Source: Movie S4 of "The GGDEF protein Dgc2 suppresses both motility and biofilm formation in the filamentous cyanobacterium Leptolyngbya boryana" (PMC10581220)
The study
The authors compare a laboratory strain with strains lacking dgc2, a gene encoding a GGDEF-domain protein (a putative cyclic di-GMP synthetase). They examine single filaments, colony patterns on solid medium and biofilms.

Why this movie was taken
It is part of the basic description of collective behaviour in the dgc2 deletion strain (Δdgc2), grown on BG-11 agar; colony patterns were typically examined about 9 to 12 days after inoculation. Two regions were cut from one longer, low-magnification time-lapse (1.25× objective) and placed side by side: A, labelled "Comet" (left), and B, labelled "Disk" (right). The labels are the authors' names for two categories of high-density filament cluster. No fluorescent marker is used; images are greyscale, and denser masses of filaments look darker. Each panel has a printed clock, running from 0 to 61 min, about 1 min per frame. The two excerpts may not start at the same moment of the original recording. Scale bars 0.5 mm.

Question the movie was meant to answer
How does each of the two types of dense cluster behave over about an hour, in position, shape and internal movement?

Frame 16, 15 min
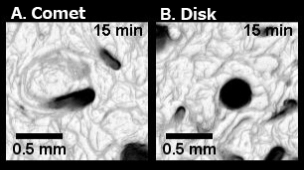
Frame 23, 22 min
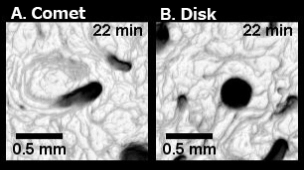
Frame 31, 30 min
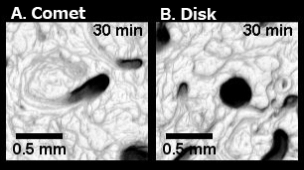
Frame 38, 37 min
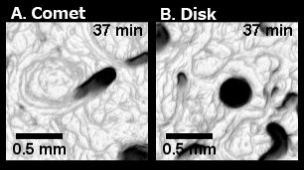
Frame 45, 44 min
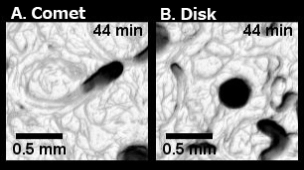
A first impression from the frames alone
A diffuse patch of filaments inside the loop condenses into a tiny nested whorl. Seen: a broad, even grey patch occupies the right end of the loop in the first 20-25 min. It becomes smaller and better defined, and from about 50 min it looks like fine concentric arcs around a small centre, nested inside the larger loop. The notes treat the loop only as persisting arcs. Inference: loosely packed filaments may be winding into a vortex without a comet closing head to tail, which would be a second, low-density route to a disk. Alternatively, the patch may simply be thinning and exposing arcs that were always there. Its circulation is not resolved.

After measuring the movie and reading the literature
Faint whorl is a dead disk's leftover
In this one case, the small grey whorl that seems to condense beside the comet lies exactly where a spinning disk of filaments stood until a comet hit it about two hours earlier, and it fades rather than becoming a new disk.

What could not be shown comes first. Single filaments are not resolved, so whether the same filaments persist, or whether the arcs are old trails, is untested. A general rule that pale patches mark former disks came out against: only 2 of 20 similar patches in the parent movie had an earlier stationary dense spot on record. The claim below concerns one patch.

Beside the comet in Movie S4A lies a faint loop, with a grey patch at its right end. The first reader asked whether loose filaments were winding into a new vortex there. The patch and its arcs are real, but they do not progressively organise. Area falls from about 540-590 px to 334 px by frame 37, then partly regrows to about 430. Darkness ends lower than it began, with one rise while a dark bundle passes. Arc contrast doubles by frame 43 and is nearly back to its starting level by frames 55-61. Optical flow shows a weak counterclockwise bias, about two standard deviations above 82 background positions and absent in some quadrants.

The decisive evidence is the parent recording, Movie S3B, matched with correlation 0.96. For more than three hours before the clip a compact disk about 0.31 mm across occupied this spot, its centre about 22 um from the later patch. It turned counterclockwise at about 12.5 degrees per minute. About 130 min before the clip a large comet ran into it. The mass unwound and left as comets, which laid the faint loop and became the comet of Movie S4A. Site darkness fell from 178 to 81 between -120 and -48 min and to 67 by the clip's end. It stayed near 65-70 for three hours, was raised at times by crossing streams, and reached near-background levels after about eight hours. No disk is visible there later, and the patch shows no sustained rotation.

The patch is best read as the leftover centre of a collapsed disk. That the comet caused the collapse is inferred from timing. Similar remnants are visible in Movies S6 and S7, and the authors describe two: one almost motionless, one rotating for about 30 min before stopping (Fig. S9). Fig. S6A shows this region without mentioning the patch. Collapse of a disk by a comet is also known in Pseudanabaena (PMC8365994). What is left as new is only the history of this site. Following single filaments at higher magnification through several collapses would show whether old circular tracks still guide traffic.

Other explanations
1. New low-density winding into a disk (first reader), about 4%. For: area falls, arcs sharpen to f43, weak CCW bias. Against: the disk came first, net darkness falls, arc contrast falls back by f55-61, and no disk follows.
2. Ordinary pale texture or thinning, unrelated to the disk, about 7%. For: 18 of 20 similar pale spots had no recorded earlier dense spot. Against: this site coincides with the disk to about 22 um (chance to fall in any formerly dense area about 7%), and the patch is followed through the collapse without a gap.
3. Display, compression, focus or drift, under 1%. The fixed spot is steady and the parent movie shows the same patch. The finest 1-2 px rings could owe something to sharpening or compression.
4. Stray traffic as the source of the CCW signal: probably contributes. A dark bundle swings round the right and top edge in frames 9-29.

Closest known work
Nearest: PMC10581220 (opened, source). Same: residual centre after comets leave a disk. Left as new: only this site's history, which the text does not name.
PMC8365994 (opened; Pseudanabaena NIES-4403): a comet hitting a disk collapses it (Fig. 6i, Movie S14); disks form by comet self-following. Same sequence; no remnant discussed in the passages read.
PMC11578882 (opened): reticulate bundles can resemble vortex lattices without confined circulation. No disk collapse in the passages read.
PMC5072692 (not opened, abstract only): Paenibacillus colonies spiral and become static; formation, not decay.

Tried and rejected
Polar kymographs of the patch in S4A gave inconsistent lags. In S3B the method found clear rotation of the earlier disk (30 deg, r 0.96) but for the ghost 5 and 25 deg at lags 1 and 2 (r 0.55, 0.36), then 0 and -5 deg: no sustained rotation. A reference disk in S3B and the saturated disk of panel B gave no readable rotation. Two scripts failed or were spoiled: memory error, panel border counted as dense sites, redone in checks. The scale-bar readout in a check failed, so S3 scale comes from the template-match ratio. The rule 'pale patches are former disks' was tested and dropped (2 of 20). The rise at f44-54 as condensation was dropped because it falls again.

